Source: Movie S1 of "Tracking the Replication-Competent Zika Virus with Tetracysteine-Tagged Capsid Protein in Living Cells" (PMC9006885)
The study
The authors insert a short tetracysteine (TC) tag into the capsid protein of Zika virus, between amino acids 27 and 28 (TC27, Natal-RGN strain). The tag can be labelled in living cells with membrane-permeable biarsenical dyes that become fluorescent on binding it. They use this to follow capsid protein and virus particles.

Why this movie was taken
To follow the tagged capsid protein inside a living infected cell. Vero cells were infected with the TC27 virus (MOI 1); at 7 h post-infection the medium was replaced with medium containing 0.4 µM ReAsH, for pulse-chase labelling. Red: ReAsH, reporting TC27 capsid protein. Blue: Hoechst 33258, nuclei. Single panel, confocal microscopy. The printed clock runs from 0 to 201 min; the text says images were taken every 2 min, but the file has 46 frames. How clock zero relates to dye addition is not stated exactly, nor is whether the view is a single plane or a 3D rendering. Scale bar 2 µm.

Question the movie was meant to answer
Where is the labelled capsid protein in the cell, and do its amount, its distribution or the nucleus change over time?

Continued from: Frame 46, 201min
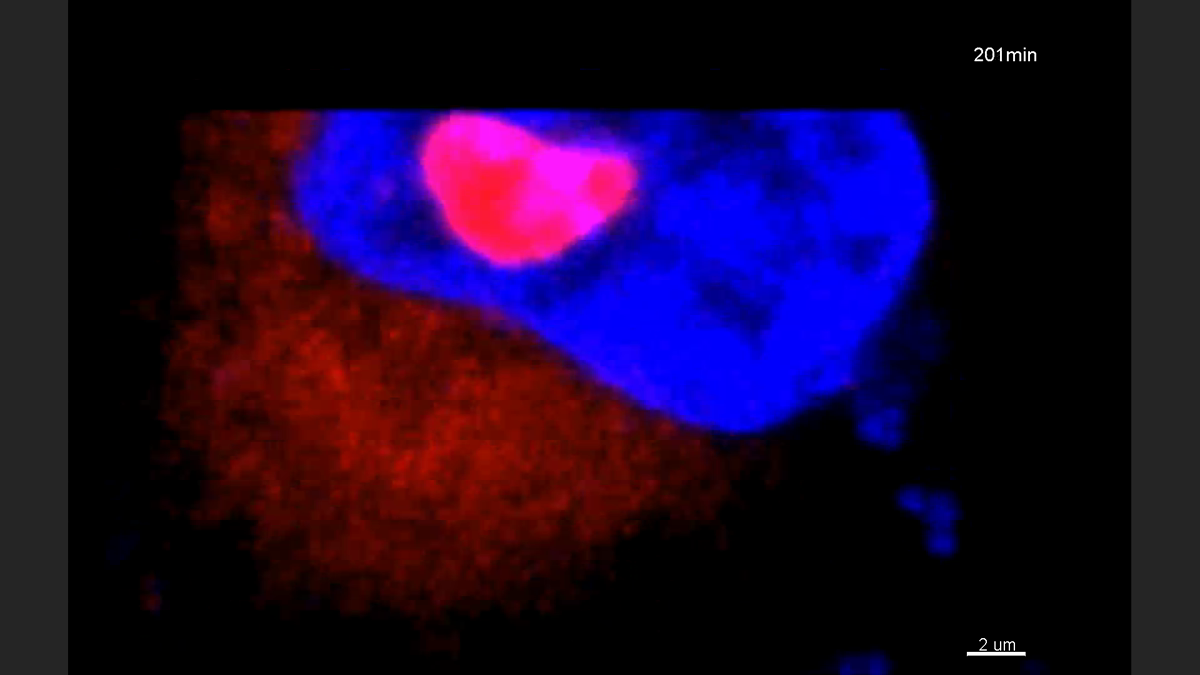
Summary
Zika capsid protein, made at the ER, packages viral genomes there, but in flaviviruses some also enters nucleoli; tagged dengue capsid was seen there by 2 h after viral RNA delivery (PMC7260208). In this Vero cell, ReAsH-labelled material, presumably TC27 capsid, is weak at 0 min in a perinuclear meshwork and a nuclear patch. The patch sharpens within 5–10 min into a two-lobed body beside dense chromatin, probably a nucleolus. Both pools brighten strongly until about 90 min, and the nucleolus enlarges from about 16 µm² at 30 min to 28 µm² at 110 min while the nucleus keeps its width.

After that the pools diverge: the nucleolus keeps brightening until the display saturates, while the meshwork levels off, then dims from about 160 min. The nucleus turns by roughly 35° in all, with bouts at 15–30 and about 75–135 min, and bends. From about 95 min the meshwork clearly shifts the same way around it. Cytoskeletal force probably drives this, though the whole cell could be turning. The nucleus neither fragments nor condenses generally.

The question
The movie answers location fairly clearly, but amount only partly. ReAsH signal lies in perinuclear cytoplasm, probably ER, and in a presumed nucleolus (60, 110 and 170 min). Both pools grow between 0 and 90 min; from 90 to 120 min the gain is mainly nucleolar. From about 120 min the nucleolus increasingly reaches the display's ceiling, so a late plateau there cannot be claimed. The meshwork moves toward the nucleolar end and by 185 min has left the tip of the far lobe. The nucleus turns and reshapes but stays intact.

Brightness cannot separate capsid synthesis from dye binding; the Hoechst signal rises by about half as well, so dye loading may continue. A companion movie of the same study favours some synthesis: in cells already labelled with FlAsH, ReAsH rises from near zero over 120 min in both the cytoplasm and the nuclear body, provided FlAsH had occupied the older tags. Without an uninfected or untagged-virus control, ER or nucleolar markers, or resolved particles, the movie does not prove capsid identity, compartment identity or transfer between pools.

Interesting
First, the presumed nucleolus enlarges by about 70% between 30 and 110 min as a chromatin-poor gap opens and the chromatin clump beside it shrinks. Stored capsid or altered ribosome production could do this. Zika capsid has been linked to nucleolar disruption in neural cells (PMC5709411), which is not obvious here. Confidence is moderate, because a focus shift could mimic it. Z-stacks at unsaturated exposure with fibrillarin and nucleophosmin markers, in infected and mock cells, would test this and also whether the smaller lobe's dim centre truly fills by 170 min.

Second, the nucleus turns and bends, and the meshwork shifts the same way around it. The movement is fairly certain, a viral cause is not. In other Zika-infected cells the nucleus becomes bean-shaped beside the viroplasm, which organises microtubules (PMC8699624). Comparing mock-infected, dye-treated cells with infected ones, with tubulin imaging and brief nocodazole treatment, would test it.

Third, a weakly labelled juxtanuclear pocket appears by 15–20 min, is clear by 60 min, moves with the meshwork and gradually fills. It may be the core of a ring-shaped viroplasm, where the centrosome sits in other Zika-infected cells (PMC8699624), or the low-density perinuclear ER that a dense ER crescent surrounds (PMC7708840); a vacuole is less likely. Live pericentrin, Golgi and ER markers, or correlative electron microscopy, would identify it.

